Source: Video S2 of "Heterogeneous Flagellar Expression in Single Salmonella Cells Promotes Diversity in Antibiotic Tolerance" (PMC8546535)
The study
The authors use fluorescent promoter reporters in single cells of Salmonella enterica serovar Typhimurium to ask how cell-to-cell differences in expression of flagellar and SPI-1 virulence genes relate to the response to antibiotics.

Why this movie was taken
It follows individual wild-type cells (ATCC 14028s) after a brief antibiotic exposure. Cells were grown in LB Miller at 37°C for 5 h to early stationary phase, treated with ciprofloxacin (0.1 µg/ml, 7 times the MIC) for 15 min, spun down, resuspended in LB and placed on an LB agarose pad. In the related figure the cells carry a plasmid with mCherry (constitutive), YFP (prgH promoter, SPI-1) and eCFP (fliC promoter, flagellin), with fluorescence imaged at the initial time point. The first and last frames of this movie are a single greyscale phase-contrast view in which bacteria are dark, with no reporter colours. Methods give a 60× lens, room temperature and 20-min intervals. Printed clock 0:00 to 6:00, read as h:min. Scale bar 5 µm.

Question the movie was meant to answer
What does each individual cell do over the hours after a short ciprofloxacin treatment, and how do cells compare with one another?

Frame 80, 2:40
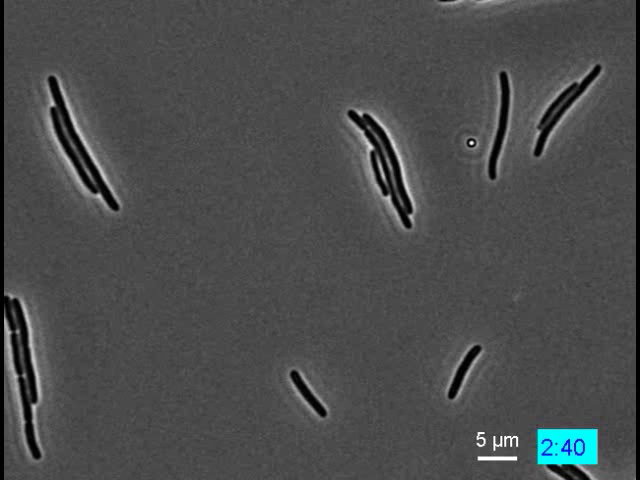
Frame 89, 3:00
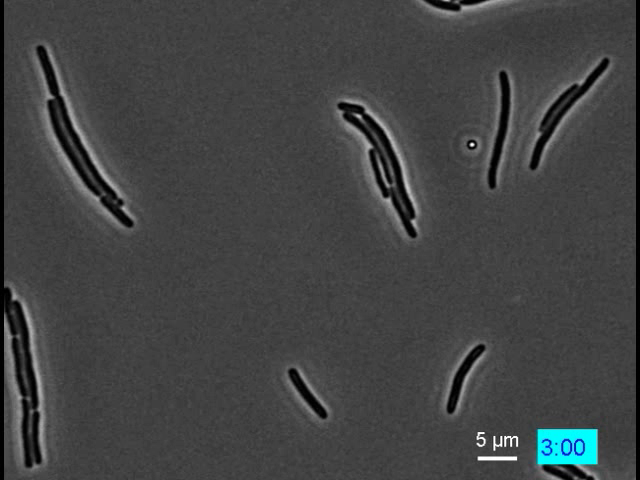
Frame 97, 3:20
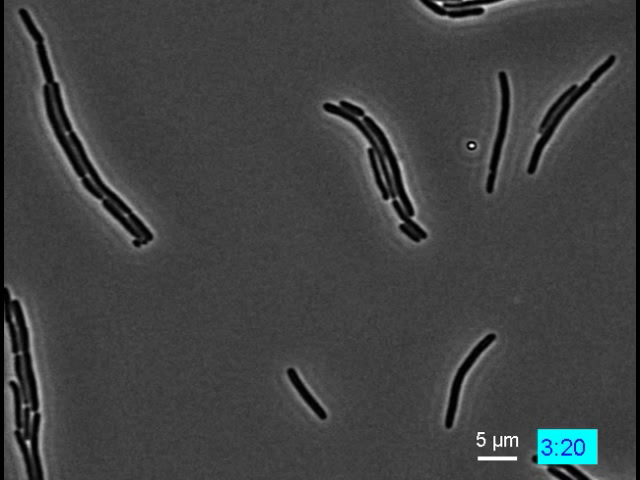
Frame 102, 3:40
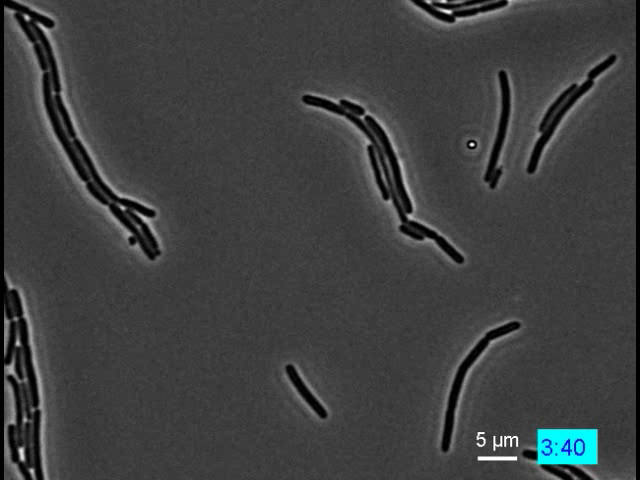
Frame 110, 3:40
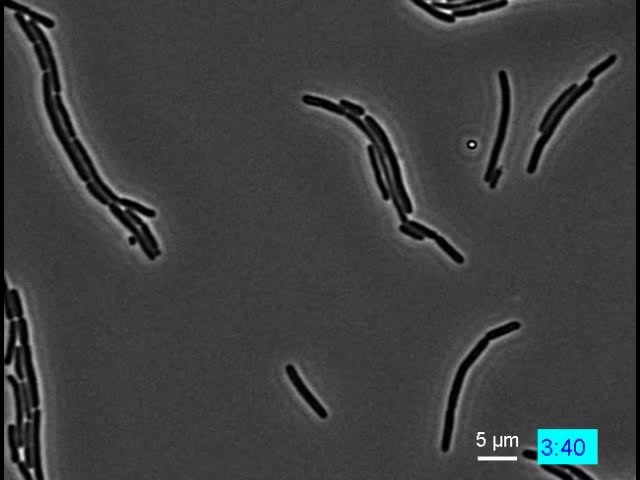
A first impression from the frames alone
One last near-pole division, after which both the filament and its end cell stay arrested. Seen: each filament pinches near one pole at about 3:20 and sheds a small cell (about 2.5 and 4 µm) at 3:40. The right-hand body has then essentially stopped. The particle filament slows and stops by about 4:40. Neither end cell grows for more than 2 h. Established: SulA blocks FtsZ, and nucleoids normally inhibit septation over them. Inference: division competence returned without recovery of growth, so septation here is not a marker of successful repair. Two independent founders doing this once and stopping suggests a distinct fate, perhaps septation over a DNA-free pole or through a fragmented chromosome.

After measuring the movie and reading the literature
Two doomed filaments divide once, then stop
After a short ciprofloxacin dose, 2 of 11 Salmonella cells in this one field grew into filaments, cut off one smaller end cell and then stopped growing in both parts; the source paper already names and counts cells that divide only once and arrest.

No DNA, SOS or viability label exists here and no second treated movie was supplied, so cause cannot be tested. What can be tested is what the cells did.

Of 11 founders in view, counted by eye, 2 grew into filaments after ciprofloxacin, divided once and gave two products that stopped. Four never divided and stopped or faded, and five divided repeatedly. The first reader's observation is therefore real, in 2 of 11 cells of one field. The particle filament reached 16.0 µm at 3:20 and split off a 2.5 µm cell; the right-hand cell reached 18.8 µm and split off a 4.6 µm cell. Each was one continuous rod before the notch, and neither end cell grew.

Two details need correcting. The right-hand septum lies at about a quarter of the length, not close to the pole. And the bodies differ: the particle filament elongated another 2.5 µm and stopped at 4:40, while the right-hand body stopped at once and then shortened by 1.8 µm between 5:00 and 5:20, with its neighbour and the particle in place. I infer turgor loss or death, but width and darkness did not change.

The reader proposed that division returned without growth. Both cells were elongating when notches appeared, so growth failed with or after septation; the particle filament was already slowing. The comparisons argue against a distinct fate. Filament A in the middle cluster stopped at about 15 µm with no division. Its neighbour B shed end cells that multiplied while the remaining body turned pale. The bottom-right founder cut off an end cell at a similar quarter position, and it multiplied. Septum position thus does not separate the fates here. The narrower point, that septation did not mark recovery in these two cells, stands.

A DNA-free end cell is plausible for the 2.5 µm product, since E. coli with chromosome breaks sheds anucleate cells from filament ends. It is less so for the 4.6 µm one. Prophage killing is possible in this strain. Neither was tested.

The source paper shows these very cells and says some underwent 'only one division before growth arrest or cell lysis'. It pools them with undivided cells in Figs 4C, 5, 6A, 8B, S4, S5 and S7; untreated cells divide normally. Growth followed by arrest is also reported for E. coli non-survivors after ofloxacin. What remains is a description of two cells, suggesting that the one-division class be counted separately with a nucleoid label.

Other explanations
1. End cells lack DNA or carry a fragment: about 35% for the 2.5 µm cell, 15% for the 4.6 µm cell; may coexist with the best explanation. For: shown in E. coli after chromosome breaks; minicell-like bodies (one measured, about 0.8 µm) stay tiny in a proliferating upper-left lineage. Against: the 4.6 µm cell is longer than middle-B end cells that multiplied (3.1-3.5 µm). Untested: no DNA label.

2. A distinct 'single terminal division' fate: about 5%. For: the two septate within one frame interval of each other. Against: filament A stops without dividing; the two bodies behave differently (one grows 2.5 µm more, the other stops at once and later shortens); similar septum positions give growing cells.

3. Prophage or other late killing of the whole founder: about 20%, may coexist. For: strain 14028s has SOS-inducible prophages that contribute to ciprofloxacin killing. Against: no complete lysis of these two by 6:00. Untested.

4. Local pad or nutrient effect: under 5%. Filament A stops while lying beside growing cells; other colonies keep growing.

5. Overlap, drift or focus artefact: under 3%. Each founder is one rod before the notch, and the shortening persists in later in-focus frames.

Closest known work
Nearest overall: PMC8546535 (opened), the source paper. Same cells and same class, 'only one division before growth arrest or cell lysis'. What is left as new is only descriptive: the off-centre septum, its timing relative to growth, and the fate of both products in 2 cells.

Nearest for mechanism: PMC10051365 (opened). Wild-type E. coli after I-SceI breaks makes filaments with DNA-free zones by the poles and anucleate cells separated from the ends. Differs: stained samples, another species and damage, no growth follow-up in the passages read.

PMC6414640 (opened): E. coli after ofloxacin. All 25 non-persisters analysed eventually stopped growing; for most, fluorescence dropped then and cells appeared to lose contents. Survivors filament and septate at several sites. Differs: no one-division class in the passages read. It also describes Bos et al. (not opened): polar buds under ciprofloxacin, some growing while the filament died; that resembles middle B, not these two.

PMC12626290 (opened): prophage killing after ciprofloxacin in 14028s; no single-cell division fates in the passages read.

PMC9839882 (not opened, abstract only): filamentation and asymmetric division under sub-inhibitory ciprofloxacin. Raghunathan et al. 2020 (reference seen in a check, not opened): asymmetric division of damage-induced filaments; a lead only.

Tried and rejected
Width and darkness as signs of death: no clear change beyond focus shifts, even in the body that shortened, so the reading of death rests on length alone. Phase darkness as a DNA proxy: cells are near black (minimum 0-9), so not usable. Lengths of several proliferating end cells failed because of touching neighbours (NaN); control lengths rest on the few that worked. The end-cell length at 3:20 also failed. Filament A's late drop to about 12 µm may be a hidden tip, so it is not used. Founder counts are by eye. Movie S1 cannot test this.

